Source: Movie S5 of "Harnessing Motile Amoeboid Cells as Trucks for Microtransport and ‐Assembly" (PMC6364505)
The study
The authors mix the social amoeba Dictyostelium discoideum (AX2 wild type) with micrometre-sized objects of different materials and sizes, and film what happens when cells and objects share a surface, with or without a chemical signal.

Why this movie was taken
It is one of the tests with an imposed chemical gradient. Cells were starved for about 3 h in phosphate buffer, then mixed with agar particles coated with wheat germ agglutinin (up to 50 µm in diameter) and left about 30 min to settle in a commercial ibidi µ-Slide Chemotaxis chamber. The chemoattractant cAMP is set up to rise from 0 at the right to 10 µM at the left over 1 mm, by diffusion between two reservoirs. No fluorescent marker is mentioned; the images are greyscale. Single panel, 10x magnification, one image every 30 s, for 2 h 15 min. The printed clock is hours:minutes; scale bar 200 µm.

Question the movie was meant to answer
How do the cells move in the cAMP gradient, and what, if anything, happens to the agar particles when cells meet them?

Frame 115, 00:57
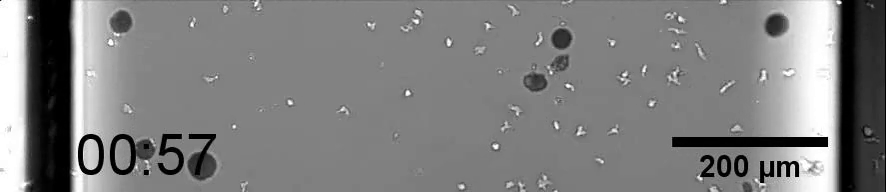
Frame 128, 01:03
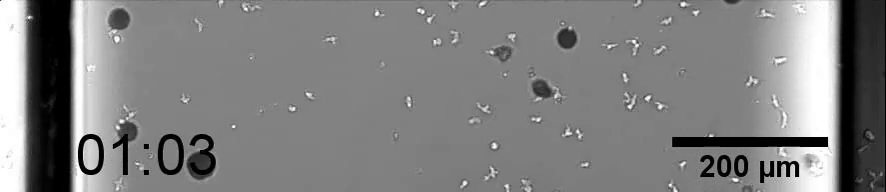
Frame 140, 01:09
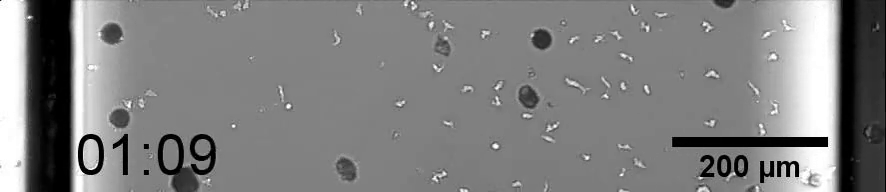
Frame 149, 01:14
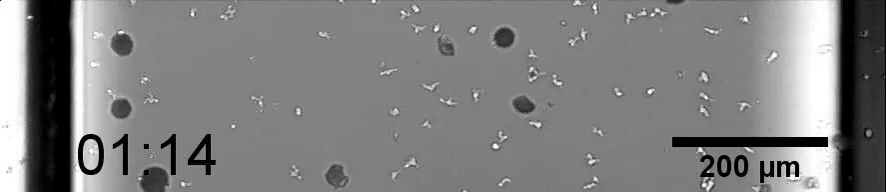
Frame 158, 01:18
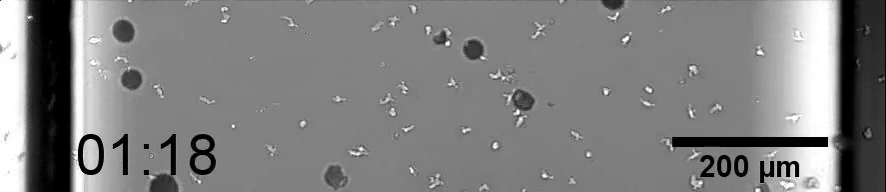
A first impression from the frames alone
A crawling cell arrests and stays put for about 50 min while still changing shape. The notes treat the rounded cells that stay behind as possibly dead. In the close-ups, what appears to be one cell creeps roughly 40 µm up-gradient between about 00:57 and 01:24. It then holds its position to within a few micrometres until 02:15, judged against a fixed speck. It is not inert: its outline goes from compact to two-lobed (about 01:51-02:00) and three-lobed (02:07), and it puts out a thin protrusion toward the source at 02:11. The frames show a switch from crawling to in-place shape change. It stops about when the motile population has left its neighbourhood. It could have lost a usable gradient, lost cAMP relay from neighbours, become over-adherent, or be a slow developer. The cause is inference.

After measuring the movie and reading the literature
An amoeba stops crawling but keeps changing shape
One slime-mould amoeba that had crawled up a chemical gradient for about a quarter of an hour slowed while two other cells crawled past it, then stayed within a few micrometres for about 40 minutes while still pushing out and pulling in protrusions.

What cannot be tested comes first: there is no viability dye, polarity marker, cAMP map or restart pulse, and none of the three other movies opened allows a repeat. The cause is therefore inferred, and the firm result concerns one cell.

A wave of starved Dictyostelium crosses this chamber towards high cAMP, leaving some cells behind. The first reader proposed that one of these had crawled, then stopped while still changing shape. I tracked the best match in one unbroken track from frame 111. It enters from the right margin, runs up-gradient at up to 7 µm/min for about 14 minutes, drops to 2-3 µm/min by frame 143 and makes almost no further progress after 173, though it still shifts sideways until about 190. From 01:36 to 02:15 it stays within 6.8 µm of one point. Its outline still changes 4-10 times more over two minutes than those of round reference bodies, and thin protrusions come and go, declining with time.

Two of the reader's details were wrong: at 00:57 the cell was 88 µm from the speck, so a neighbour was probably taken for it, and it climbed 88 µm rather than 40. The slowing was also gradual.

Did it stop because its neighbours left? Not at first: it slowed with 3-6 moving cells within 100 µm, and two cells passed 45 µm away, going up-gradient, at frames 166 and 179. But the last stage does match their departure: progress ends at 173 and nearby movers first fall to zero at 180, return briefly, and are gone from 198. Loss of relay or gradient may thus have completed the arrest. The furthest tip also pointed to the source-facing half in 51 of 79 frames, so loss of direction sensing is not shown.

Of 11 cells or bodies left behind and tracked long enough, only this one is a verified run followed by a stop; a second, at x=754, drifted in slowly. Four of eight measured stay clearly active.

The paper does not report it; Figure 2A and Figure S2 concern cargo and the chamber. The nearest known work, from the same group, shows starved cells protruding in place beside fast ones; slow non-chemotactic cells in gradients and live non-aggregating cells are also documented. What remains is one within-track example of a known kind. It also suggests, as an inference, that displacement alone can miss a live cell.

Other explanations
1. Loss of relay or quorum as neighbours leave, as in the loner model of PMC7081983 (about 20%). For: up-gradient progress ends at frame 173 and movers within 100 µm first reach 0 at frame 180 (then 2, 3, and 0 from 198 on), so the final stop does match their departure. Against: the main slowing, by frame 143, came about 18 min before that first zero. It could explain the final stop or the failure to restart.
2. Loss of usable gradient through receptor saturation, background rise or degradation (about 20%). For: imposed cAMP at x=672 is about 2 µM by linear interpolation (inference), far above usual receptor affinity (established knowledge); no mover is seen behind the cell from frame 180. Against: overtakers were directed at the same x until frame 179; tips kept a source-side bias; cells behind a self-generated wave walk randomly in PMC4794234 rather than stay confined.
3. Excess adhesion, debris or damage (about 10%). For: it works around one spot, and its area and activity fall with time. Against: no visible contact with the speck; no adhesion readout.
4. Death for the whole 39 min: contradicted by protrusions. Gradual decline is not excluded.
5. Identity swap, focus or codec noise: rejected for this track; a swap probably does affect the reader's 00:57 position.

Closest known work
Nearest: PMC6107139 (opened at passages). AX2, Potsdam group: after equal starvation some cells make short random movements around their initial position while others run. Same: protruding in place. Differs: no gradient, and no single cell shown going from running to resting in the passages read.
PMC3360683 (opened at passages): slow non-chemotactic cells as one of four classes in linear gradients. Differs: class is per track, not a change within one.
PMC4184345 (opened at passages): up to 15% of starved cells do not aggregate, are alive and motile, and have not stably lost the ability to aggregate; cells with no displacement over 1-2 h were subtracted, displacement being the viability indicator. Differs: no imposed gradient.
PMC7081983 (opened at passages): loners left without a quorum as aggregators leave. Differs: model and counts, no single-cell stop.
PMC4794234 (opened at passages): cells behind a wave lose direction. Differs: they keep walking.
Left as new: one within-track example, in a gradient.

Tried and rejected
Two-cell merger: none seen; area 45-47 px then 39-41 (population median 30, 90th percentile 44), so a large or multinucleate cell, or an unresolved pair throughout, is not excluded. Stage drift: speck template gave zero shift in about 102-104 of 151 frames per axis, with scatter to the 3 px search limit elsewhere (median correlation 0.79), so it is a weak control; the round reference (RMS 1.2 µm) is the better bound. The round references are presumed inert, not proven. Overtaking: the automatic search gave 4 crossings (frames 132, 166, 177, 179). Frame 132 came before the slowing; the one at 177 (124 µm away, 18.2 µm/min) is probably a linking error; neither is used. Alternative cells (557,144) and (493,98) drift more (rms 6-8 µm) and fit worse. Other movies: S6 too crowded; S9 shows isolated cells after streaming but its kymograph resolves no single stops; S3 has no gradient.

